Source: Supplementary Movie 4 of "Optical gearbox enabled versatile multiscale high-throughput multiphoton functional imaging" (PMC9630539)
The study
The authors build an add-on "optical gearbox" that speeds up laser scanning in two-photon microscopes, and test it by imaging neuronal calcium and blood flow in the brains of living mice.

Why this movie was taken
It is part of the blood flow test. Awake mice with a curved glass cranial window were injected retro-orbitally with FITC-dextran, which labels the blood vessels, and with 4 µm fluorescent beads, which are carried by the blood plasma and serve as flow tracers. Signal is shown in grey; the two labels are not colour-coded. Left panel: resting; right panel: during stimulation, when compressed air was blown on the left whiskers. In the paper, five brain regions were measured in turn at 200 frames per second, for two seconds at each visit; which region is shown here is not stated. The printed clock runs from 0.000 to 7.495 s; whether this is one unbroken recording is unsure. Scale bar 20 µm.

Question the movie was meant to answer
Can individual beads be followed in the flowing blood at this frame rate, and how does their movement compare between rest and whisker stimulation?

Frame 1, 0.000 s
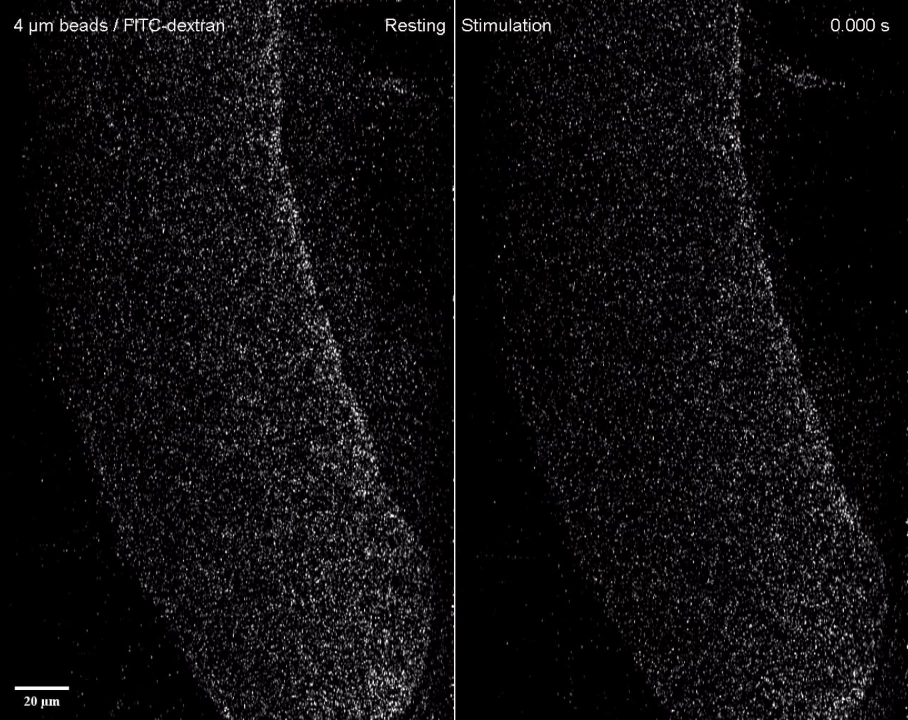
The system is a blood vessel at or near the surface of an awake mouse's brain. Endothelium encloses a lumen where red cells travel suspended in plasma. FITC-dextran labels the plasma, while red cells exclude it; the 4 µm beads, somewhat smaller than a red cell, ride along and report local speed. In laminar flow, speed is expected to peak near the axis and fall toward the wall.

Whisker deflection normally excites the opposite barrel cortex, where active neurons, with help from astrocytes and endothelium, relax arteriolar smooth muscle. Upstream resistance drops and blood flow rises, including in draining veins. The experiment asks whether bead motion reveals such a change here, although the region is not stated.

At this moment the same vessel is perfused with labelled plasma in both conditions, with similar calibre, so no dilation is evident. It is roughly 95 µm across its axis, which suggests a large pial vessel, probably a vein, though flow direction and wall structure are unknown. Dextran is brighter along one wall, perhaps a plasma layer poor in red cells, or a focal-plane effect. A thin neighbouring vessel lies beside it. No bead is identifiable: the fine specks are far smaller than 4 µm and mostly reflect photon noise, so speed cannot yet be judged.

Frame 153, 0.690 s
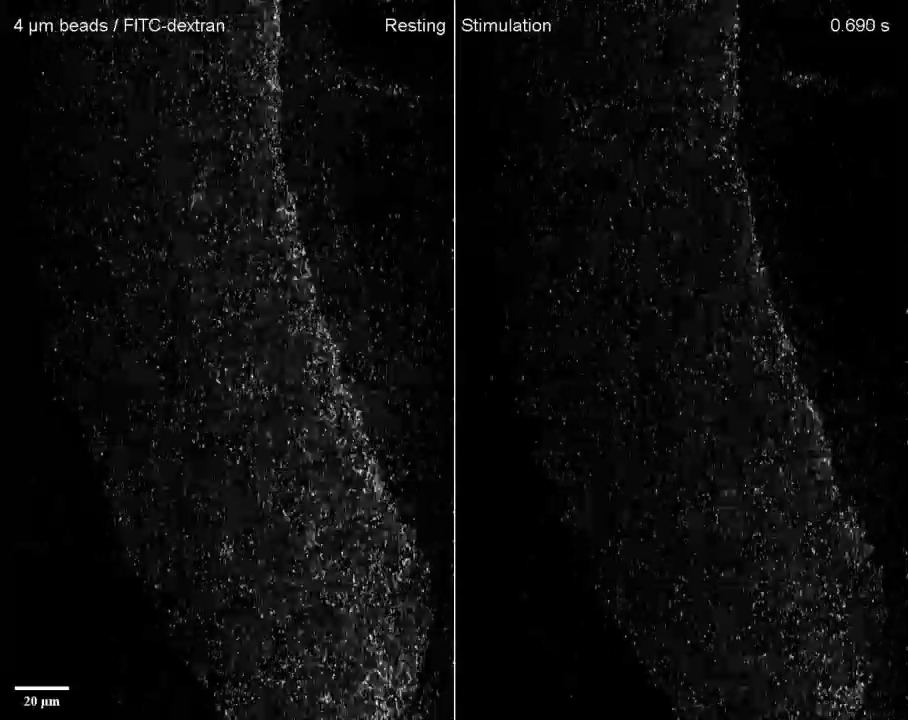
Flowing plasma carries its first beads through the vessel, away from the end where the thin neighbouring vessel lies. At rest one bead can be followed from 0.515 to 0.625 s along nearly the whole segment. It hugs the wall opposite the dextran-bright edge, and speeds up from about 2.0 to 2.7 mm/s as it shifts from roughly 5 to 11 µm inside the endothelium. That is what laminar shear predicts: faster layers lie farther from the wall. During stimulation a bead near the axis moves at about 7 mm/s from 0.340 to 0.365 s, and another mid-lumen bead is caught once at 0.165 s. One tracked bead is at the wall and the other near the axis, so their speeds do not compare stimulation with rest.

The resting track lasts about one mouse heartbeat and shows a smooth rise with no surge. In awake mice arteriolar flow stays pulsatile while venular flow is damped [PMC9191662], so this leans toward a vein, though one beat is thin evidence.

Calibre stays steady in both conditions; stimulus onset is not marked. Rapid fading and return of the dextran in both panels together most likely comes from video compression, not plasma loss.

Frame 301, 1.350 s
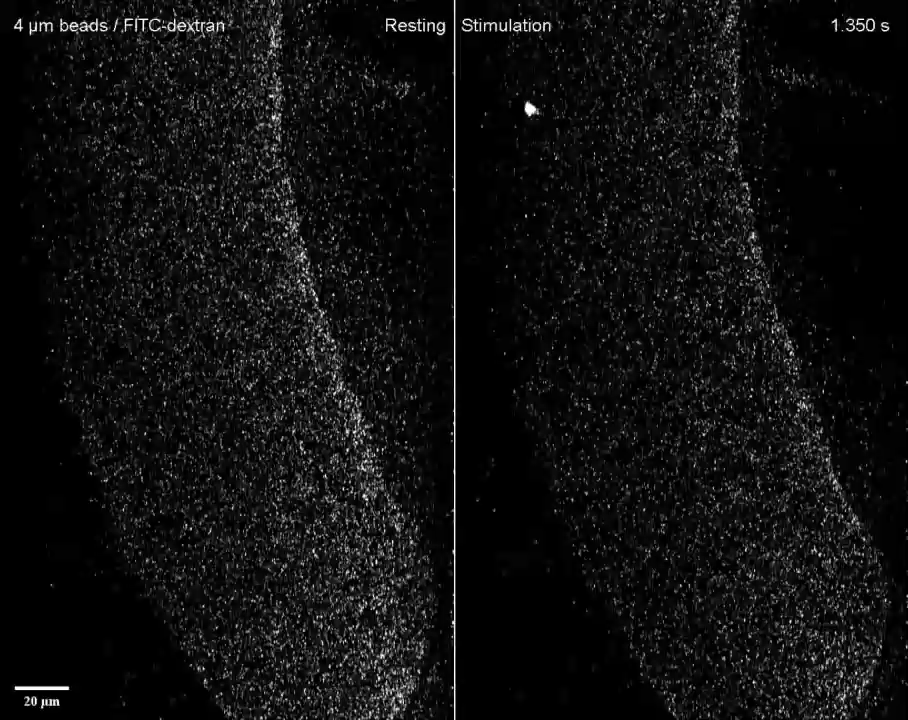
Blood in both conditions now reveals faster layers. At rest a bead about 33–38 µm inside the wall opposite the dextran-bright edge moves at about 7 mm/s from 0.705 to 0.730 s, well above the 2–2.7 mm/s of the earlier bead at that wall. The core outruns the periphery, as expected in laminar flow.

During stimulation two beads ride nearer the same wall: one at 16–24 µm moves about 5.4 mm/s (0.770–0.810 s), and one only 12–14 µm inside moves about 6 mm/s (0.840–0.865 s). A third enters at 1.350 s. Extending the shear seen in the resting near-wall bead to 13 µm would give only about 3 mm/s, so this layer appears roughly twice as fast during stimulation. That is one bead against one, and distance to the side wall ignores depth: a bead near the roof or floor of the vessel would also be slow. All beads run away from the end with the thin neighbouring vessel.

Bright beads look about 5–8 µm across, wider than 4 µm, probably because of blur and display saturation. Calibre is unchanged in both conditions.

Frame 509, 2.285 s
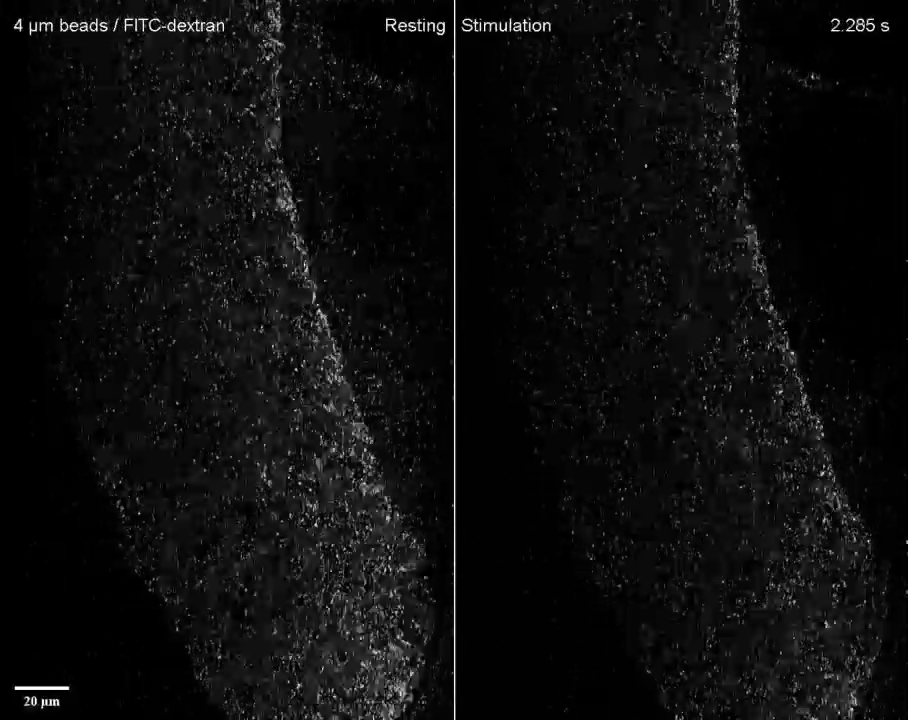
Blood during stimulation carries a run of beads through a vessel of unchanged calibre. The bead seen at 1.350 s sweeps down the segment at about 8 mm/s, 16–25 µm inside the wall opposite the dextran-bright edge, and leaves after 1.380 s. More follow: about 9.5 mm/s at 1.390–1.405 s, 8 mm/s at 2.065–2.080 s, and roughly 10 mm/s or more for beads closer to the axis at 1.475 and 1.850 s. One at 2.190–2.200 s, about 20 µm inside the wall, goes only about 4 mm/s, so lateral position alone does not set speed. It is probably nearer the roof or floor of the vessel, where flow is slower.

At rest only one faint mid-lumen bead appears, at 1.610 s. More beads per second during stimulation could mean faster flow, but also more circulating beads or a different optical section.

At these speeds a bead crosses the visible segment in about 30–60 ms, so gaps between beads mean sparse tracers, not stopped flow. There is still no visible dilation, although in other work pial arteries of awake mice reach peak dilation within 1.3–2 s of a brief whisker stimulus [PMC7481125]. This fits a vein or an unrecruited region, if the stimulus began near the start.

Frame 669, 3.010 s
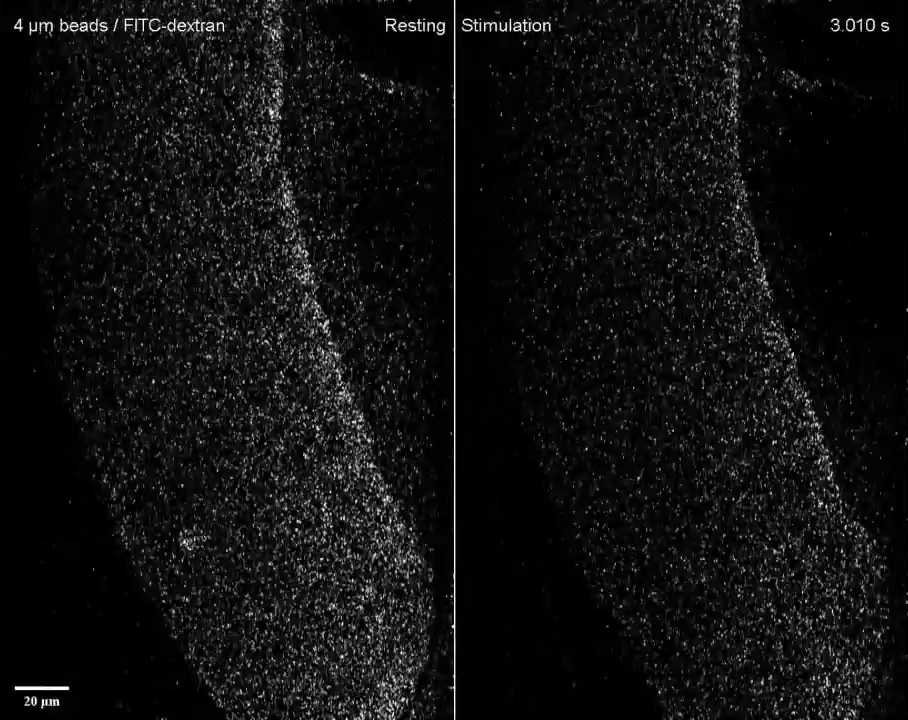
Blood keeps its fast core during stimulation: one bead about 42–47 µm from the wall opposite the dextran-bright edge moves about 11 mm/s at 2.700–2.715 s, and another, slightly off-axis, about 9 mm/s at 2.985–3.000 s. At rest a faint bead is visible at 3.000 and 3.010 s, about 20 µm inside that same wall, moving about 2.4 mm/s away from the end with the thin neighbouring vessel.

The resting bead is both dim and slow, although it lies farther from the side wall than the near-wall bead at 0.515–0.625 s, which reached 2.7 mm/s. It is probably out of focus, above or below the imaged plane, in a slower layer near the vessel's roof or floor. Distance from the side wall is therefore only a partial guide to a bead's flow layer, which limits rest–stimulation comparison.

Calibre remains steady at rest. During stimulation only, the plasma dims by about a sixth at 2.7 s and recovers within a few tenths of a second, while the far wall briefly appears about 3 µm farther in. The animal may have moved the brain slightly in depth, though video compression could contribute; constriction and re-dilation this fast is unlikely.

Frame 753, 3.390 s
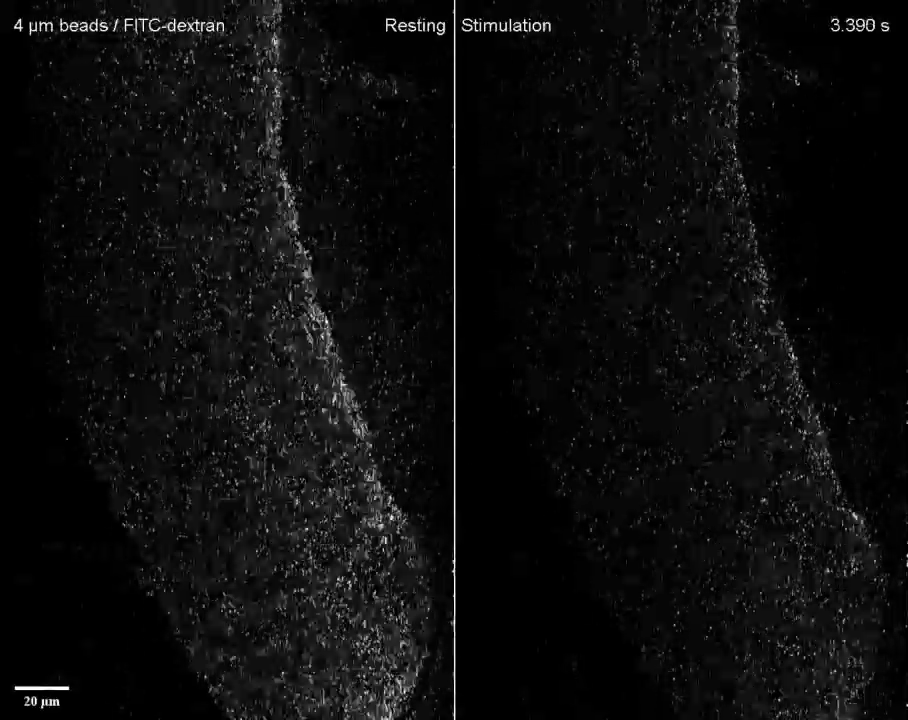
Flow carries the faint resting bead out of the segment. At 3.025 and 3.040 s it has advanced in steps of about 35 µm, still at about 2.3–2.4 mm/s, and reaches the end away from the thin neighbouring vessel. It brightens as it goes, as a bead would if it came into the focal plane, but hardly speeds up. It is gone by 3.065 s, so it was washed out, not stuck to endothelium.

During stimulation the bead of 2.985–3.000 s has also left and no further tracer is clear. A compact bright spot along the dextran-bright wall at 3.325 s barely exceeds the edge's own grain, so I would not count it. The empty plasma here reflects sparse beads and brief transits.

Calibre remains steady at rest. During stimulation the plasma starts to dim again from about 3.3 s while the resting plasma does not, which again suggests a change of imaging depth more than a vascular response.

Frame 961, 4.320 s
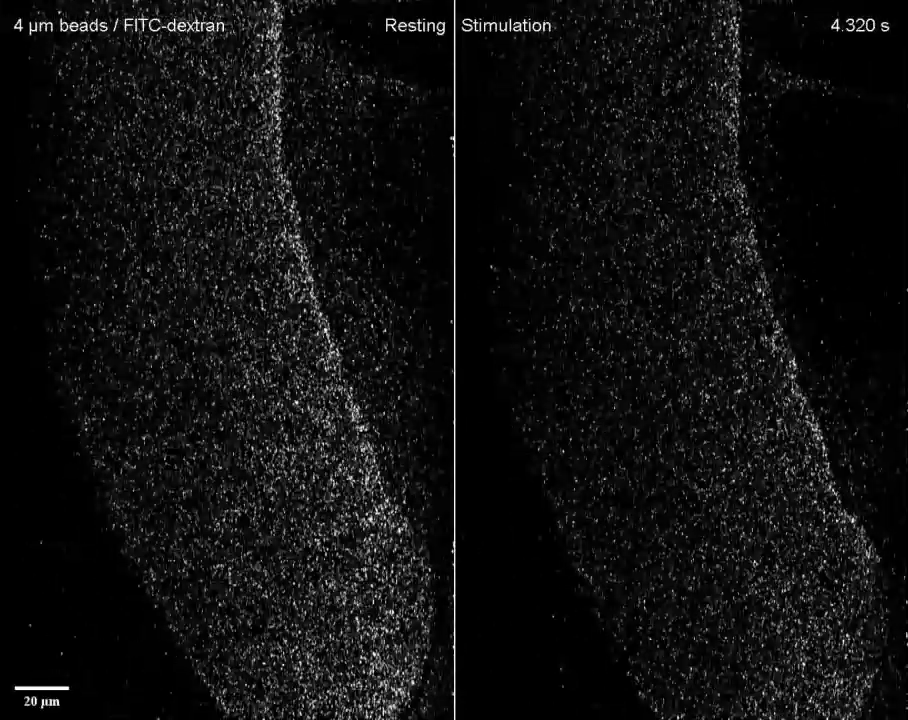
Plasma flow is readable along both walls in this interval. At rest a bright bead runs beside the dextran-bright wall from 3.430 to 3.470 s, 8–11 µm inside it and parallel to it, at about 4.2–4.7 mm/s. Another lies close to the same wall at 3.605 s. Flow is therefore brisk on this side too, somewhat faster than the 2.0–2.7 mm/s seen near the opposite wall at rest, so the profile may be asymmetric in this curved segment, or the optical section tilted.

During stimulation a bead about 20 µm inside the opposite wall moves about 8.5 mm/s (3.620–3.635 s), and one at 28 µm roughly 10 mm/s or more (3.730–3.740 s). Others are caught once at 3.605, 3.795 and 3.890 s. All tracked beads go the same way as before.

The resting vessel keeps its calibre. During stimulation the plasma is about a fifth dimmer near 3.5 s, and from about 4.2 s the outline at the far wall starts to lie farther out, while the dextran-bright wall hardly moves. The thin neighbouring vessel's in-focus stretch is also sliding toward the large vessel, which points to a shifting focal plane. True widening cannot be excluded.

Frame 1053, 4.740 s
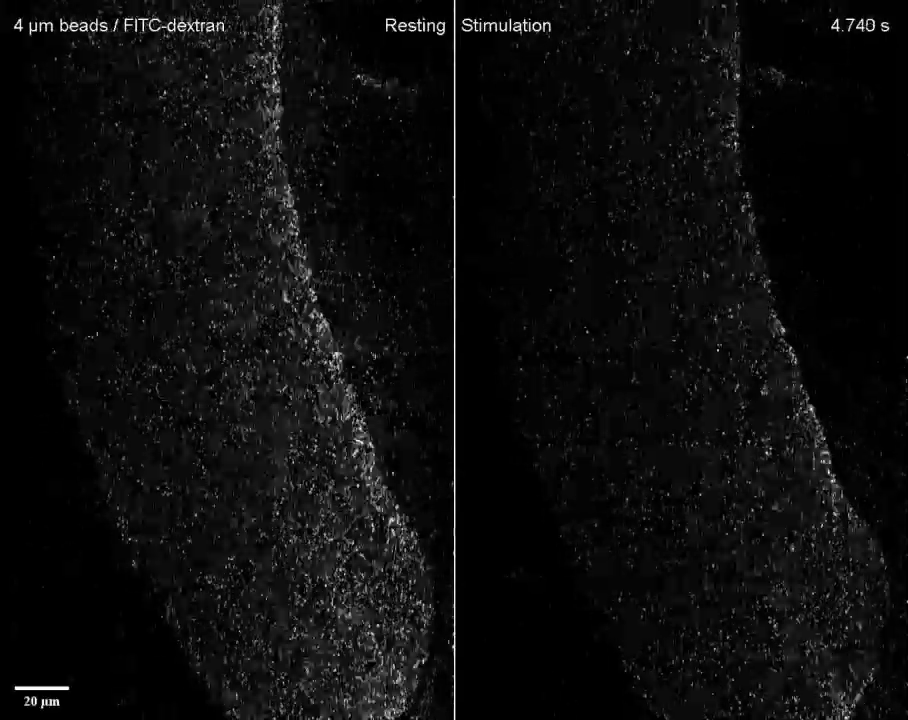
Blood during stimulation shows very fast core flow: a bead about 32–40 µm inside the wall opposite the dextran-bright edge covers about 155 µm between 4.405 and 4.415 s, at least 10 mm/s even allowing for scan timing. Another bead crosses mid-lumen at 4.685 s. At rest a faint tracer, probably a bead, moves about 3.7 mm/s at 4.590–4.605 s, roughly 15 µm inside the same wall. The resting periphery again stays well below the 6 mm/s measured at 12–14 µm during stimulation.

The resting vessel keeps its calibre. During stimulation the far wall now lies about 3–4 µm farther out than before, while the bright wall has scarcely moved. This could be taken for dilation, but the in-focus stretch of the thin neighbouring vessel has slid toward the large one over the same period. A drift in focal depth, cutting a rounded vessel nearer its widest level, explains both more simply.

The tissue beside the bright wall has been much darker during stimulation than at rest throughout. A rise in red-cell fraction could dilute plasma signal but would not darken tissue as well, so the two recordings probably differ in focal depth, excitation or circulating dextran. Layers at the same distance from the wall are therefore not strictly equivalent.

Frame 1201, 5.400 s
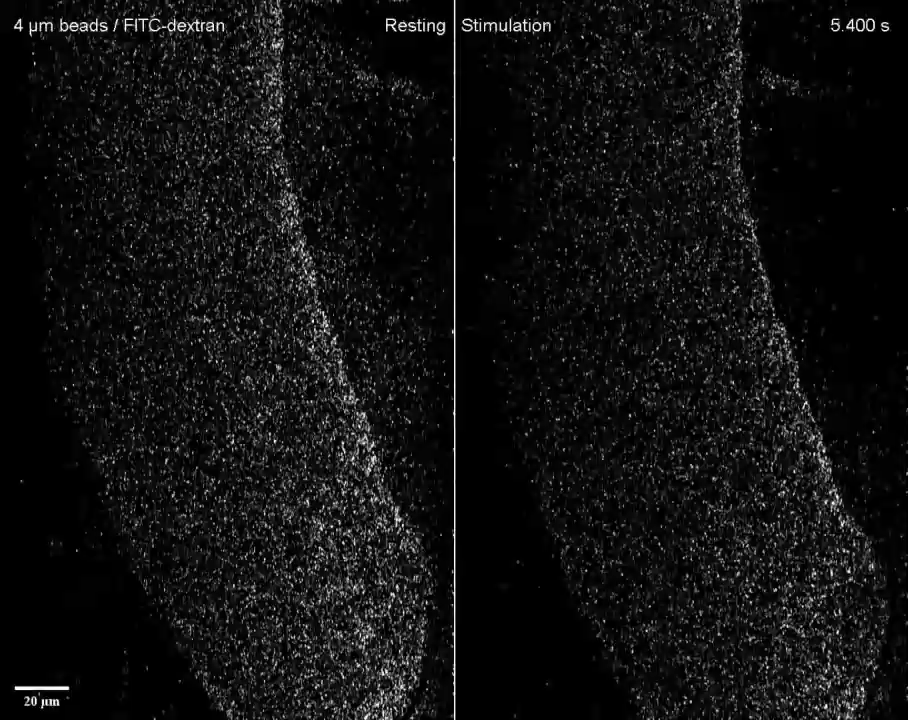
Plasma flow carries several beads through the vessel during stimulation. One, about 34–39 µm inside the wall opposite the dextran-bright edge, is followed from 4.930 s to about 4.960 s at roughly 8 mm/s, moving away from the end with the thin neighbouring vessel like every tracked bead before it. Others are caught once, at 4.970 s nearer the bright wall and at 5.160 s near the axis. At 8 mm/s a bead advances about 40 µm per 5 ms frame, so it can still be followed across several frames.

At rest a single bright bead appears at 5.390 s, about 28 µm inside the dextran-bright wall; with one sighting its speed is unknown. Core speeds so far, about 7 mm/s at rest and 7–11 mm/s during stimulation, overlap, so any difference there is smaller than near the wall.

The resting calibre is steady. During stimulation the far wall keeps its outward position of about 3–4 µm beyond where it began, without further clear change. At 5.400 s neither lumen contains a recognisable bead.

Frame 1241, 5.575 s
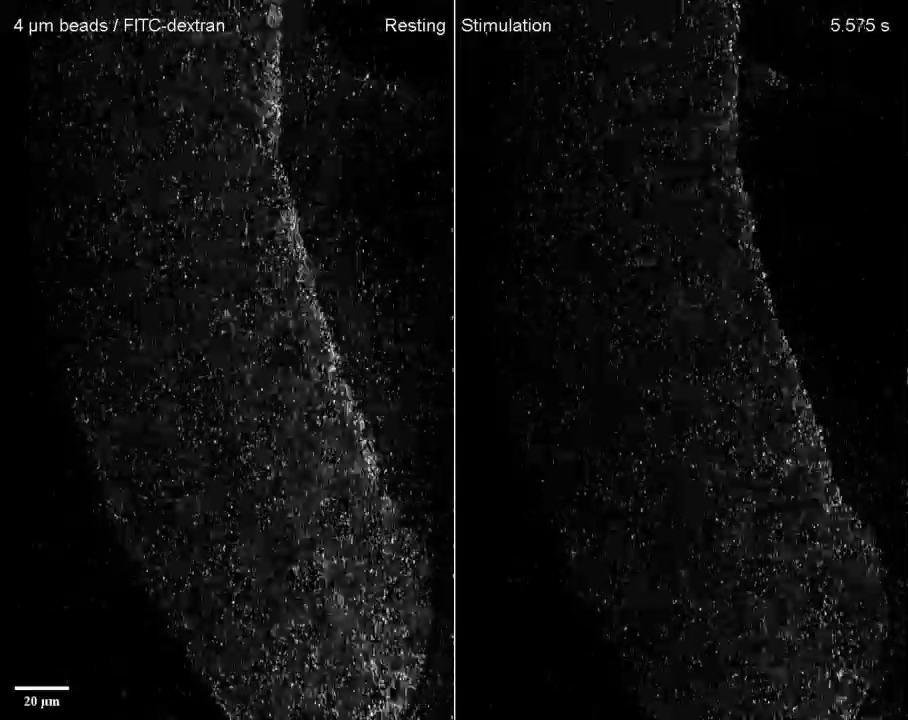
Flow delivers two tracers during stimulation, one near each wall. A bright bead, 10–12 µm inside the dextran-bright wall, moves about 8 mm/s from 5.440 to 5.455 s. A second bead appears at 5.455 s only about 5 µm inside the opposite wall, shifts to about 14 µm inside it by 5.470 s, and runs on at about 7 mm/s through 5.485 s. Both travel away from the end with the thin neighbouring vessel and are gone by 5.495 s, so neither is stuck to endothelium.

At rest, beads within about 15 µm of a wall moved about 2–2.7 mm/s at 0.515–0.625 s, 4.4 mm/s beside the bright wall and about 3.7 mm/s at 4.590 s. The stimulation beads at similar distances from the same two walls are nearly twice as fast or more, as was the near-wall bead at 0.840 s. This is the clearest sign yet of faster flow during stimulation. It rests on few beads, and the two recordings probably cut the vessel at different depths, which alone could raise near-wall speeds.

One fainter bead passes at 5.535 s. No resting bead appears in this interval. The resting calibre is steady, and the outline during stimulation stays wider than at the start.

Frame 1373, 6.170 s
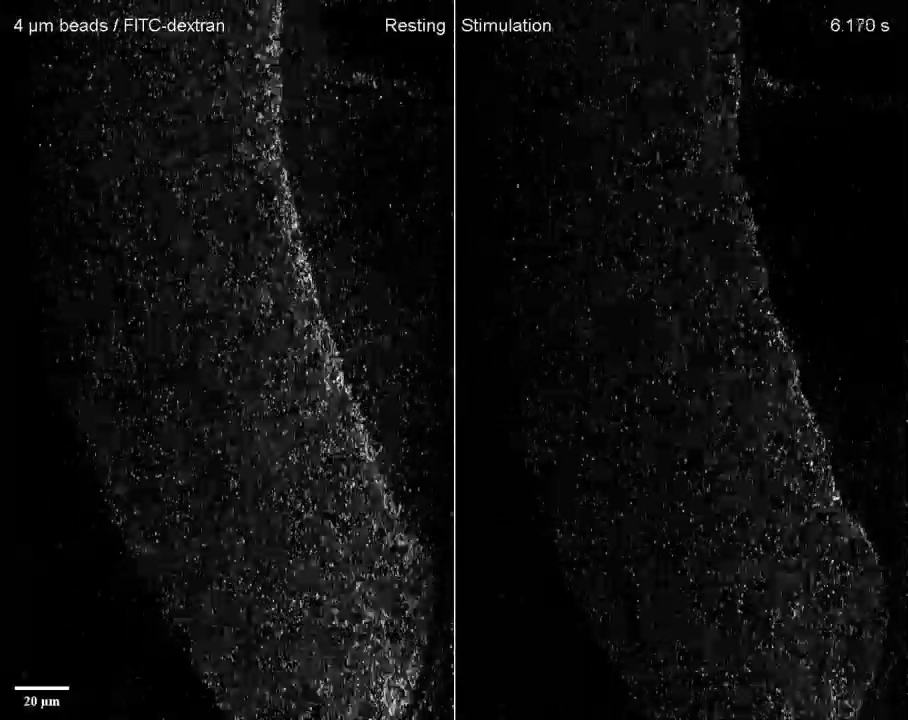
Plasma flow carries a slow bead through the vessel during stimulation. It is faint at 5.820 s near mid-lumen, brightens step by step, and advances at about 2.7–3.0 mm/s to reach the end away from the thin neighbouring vessel at 5.875 s, where the curving bright wall lies only about 10 µm away. So it is leaving, not arriving.

A mid-lumen bead this slow does not fit a position on the vessel's axis, where other stimulation beads exceed 7 mm/s. It probably travels near the vessel's roof or floor and rises into focus late, like the faint, slow resting bead at 3.000–3.040 s. This confirms that the sampled beads come from a slab of depths, and that stimulation does not make every layer fast.

Two bright beads are caught once each near the middle of the lumen, at 5.645 and 5.700 s, and must have crossed quickly. No resting bead is clear in this interval. Resting calibre is steady. During stimulation the far wall shifts slightly farther out again by about 6 s, roughly 5–6 µm beyond its starting position, and the thin neighbouring vessel's in-focus stretch continues to slide, so a drifting focal plane remains the likelier reason than dilation.

